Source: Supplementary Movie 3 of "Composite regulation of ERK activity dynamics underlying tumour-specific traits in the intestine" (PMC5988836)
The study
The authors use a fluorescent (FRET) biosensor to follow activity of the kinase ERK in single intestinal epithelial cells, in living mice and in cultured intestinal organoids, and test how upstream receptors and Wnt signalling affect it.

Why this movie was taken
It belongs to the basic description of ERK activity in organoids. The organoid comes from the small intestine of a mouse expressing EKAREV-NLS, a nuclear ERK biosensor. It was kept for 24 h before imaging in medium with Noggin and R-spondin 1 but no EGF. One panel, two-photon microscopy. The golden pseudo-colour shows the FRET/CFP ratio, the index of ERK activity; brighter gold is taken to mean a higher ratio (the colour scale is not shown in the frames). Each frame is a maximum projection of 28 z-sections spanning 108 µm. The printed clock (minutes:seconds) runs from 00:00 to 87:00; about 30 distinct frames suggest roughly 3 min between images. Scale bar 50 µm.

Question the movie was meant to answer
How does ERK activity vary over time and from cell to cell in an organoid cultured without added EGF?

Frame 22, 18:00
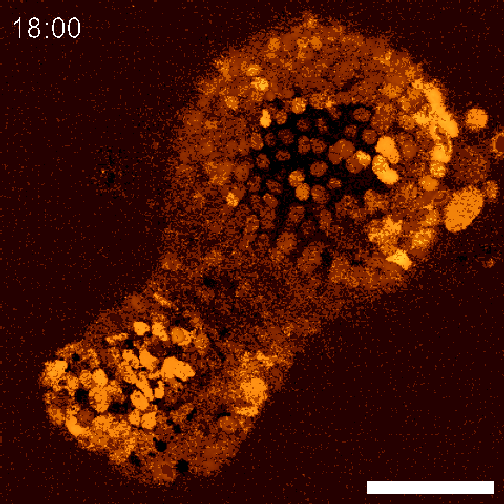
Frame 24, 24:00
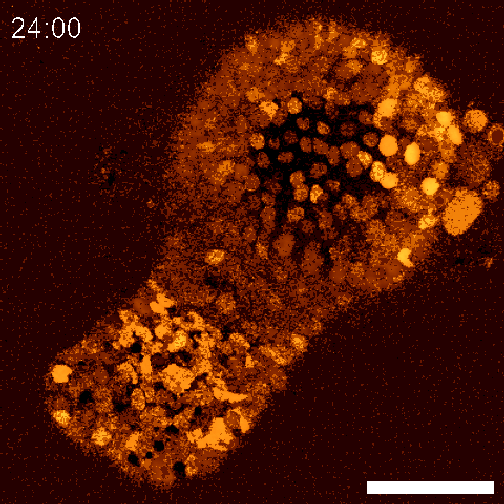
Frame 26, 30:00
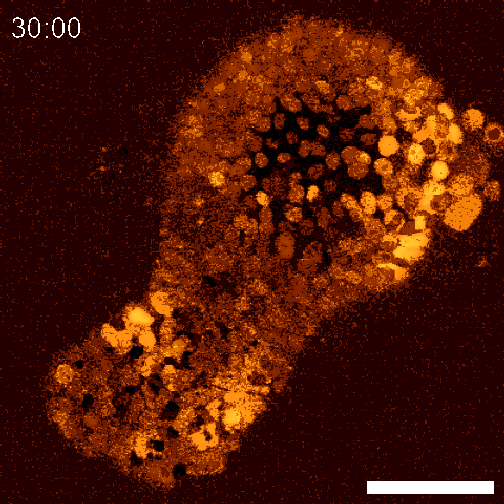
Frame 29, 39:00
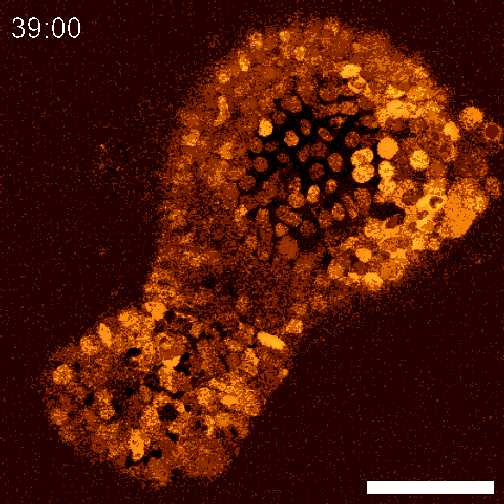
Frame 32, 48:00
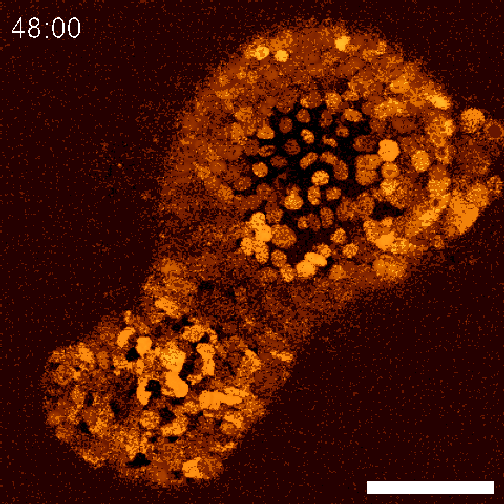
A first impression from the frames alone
Bud ERK activity repeatedly passes from the centre to the edges. Seen in frames: the bud seems to repeat one spatial sequence about four times. Central cells are high at 18:00-24:00, then two opposite flank groups at 27:00-33:00. The centre is high at 48:00, then the flank patch at 51:00-54:00. The centre is broadly high at 60:00-63:00, and outer-edge cells rise as it falls by 66:00. Centre and neck side are high at 75:00-78:00, then tip edge and flank at 84:00-87:00. The notes treat these as separate relocations. Inference: one recurring route would suggest a preferred start region with outward relay over a curved epithelium, so the paired flank groups could be one ring-like front seen in projection. A focus or tilt change that sharpens central nuclei at some times could mimic part of this, and the sequences were picked out by eye.

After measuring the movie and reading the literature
No repeated centre-to-edge ERK route found
Cells in the organoid bud switch ERK on in several flares, but in none of four did activity measurably spread from centre to edge; the one clear sweep ran from the tip towards the neck, as the paper already shows.

The first reader proposed that ERK activity in the bud of this EGF-free organoid runs from centre to edges about four times. The deciding tests, mapping in the original stacks and more organoids, cannot be run here. In the projection, 0 of 4 episodes shows a measurable outward spread.

The listed snapshots are mostly right. The bud flares at about 21-24, 60-63 and 78 minutes, with a smaller rise near 51. In the first flare, tip edge and north-west flank climb by 15 minutes, the centre and neck peak at 21 and the south-east flank at 27. Then a small central rise at 48 precedes a bright flank at 51-57, and the strong central peak follows at 63. In the last, flank and neck peak at 78 while the centre barely changes.

Arrival time in 186 patches correlates with distance from the centre at 0.22, -0.08, -0.13 and 0.02. Across 36 combinations of window and timing measure no p value is below 0.138. Power is limited: synthetic outward waves of 4 um/min are found in 58-100% of runs, but waves of 2 um/min in only 0-33% in the three shorter windows, and 8 um/min in 25-58%. An outward wave in a single later episode could therefore be missed. The north sector alone lags the centre by 3 minutes.

One of four episodes has a supported direction: the first runs tip to neck (r 0.58, p 0.012). The axis came from the paper's figure, and a direction-free fit is not significant (p 0.14). The later three have no resolvable direction, and their maps are neither alike nor provably different. Drift is small and sharpness does not follow brightness, but focus cannot be excluded in a maximum projection.

The paper already plots the first sweep in this bud: the tip-edge cell peaks before the centre and neck-side cells (Fig. 3g,h), and a kymograph carries an arrow from tip towards neck (Supp. Fig. 2d). In living gut, the one crypt I measured is also crossed from an edge (compare). With EGF, neighbouring nuclei hardly correlate (0.054, 19 pairs). The mechanism, ligand shedding and EGFR, rests on the authors' inhibitors and is untested in this movie.

Repeated radial sources are known in skin, and radial ERK waves in colon monolayers. What remains as new is only a weak absence: the later episodes did not measurably repeat the first.

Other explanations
(a) Recurrent centre-outward front: 0.07. For: centre before flanks at 18-33 min, small centre rise at 48 before the flank, north sector lag, and slow/fast waves in E2-E4 would often be missed. Against: 0 of 4 outward, tip edge before centre in E1, flank before the strong centre peak at 63, centre barely involved in E4.
(b) After E1, only uncoordinated pulses on a rising baseline, with no propagation: 0.13. For: no direction passes in E2-E4. Against: patches 15 um apart share timing (correlation 0.36, 0.20, 0.25, 0.14 in E1-E4), though smoothing and nucleus size raise this.
(c) Focus, tilt or shape change as main cause: 0.05. For: projection, lit area grows about 16%, no stacks. Against: small drift, no sharpness link.
(d) Paired flanks as one ring-like front: not testable in 2D. Against: in E1 NW peaks at 18 and SE at 27, though a smaller NW peak recurs at 30.

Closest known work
Nearest: PMC5988836, the source (opened): same organoid, same first propagation, plotted tip to neck. Left as new: only that the later episodes did not measurably repeat it.
PMC4337632 (opened): mouse skin ERK spreads radially at about 1.5 um/min, often repeatedly from the same spot, EGFR-dependent. Same idea as proposed here; differs in tissue and in having many events.
PMC9499537 (opened): human colon organoid monolayers, radial ERK waves from apoptotic cells, about 4.7 um/min. Same: gut epithelium, EGFR. Differs: flat, human, known source.
PMC8548211 (not opened, abstract): EGFR ligands act redundantly in ERK waves of migrating cells.

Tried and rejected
Bands and sectors; arrival maps, free-source fits, first positive control, cross-correlation with shift null, drift, void and sharpness checks; correlated-map null, alternative sources, map similarity; windows, three timing measures, realistic-window positive control, tip-to-neck test; Movies 1 and 2 measured. Free-source fits reach r 0.36-0.66 at scattered points, some outside the bud, each a best of many. Dropped from the first draft: "each flare takes a different path", which the data do not establish. No cell tracking in the main movie: nuclei overlap.

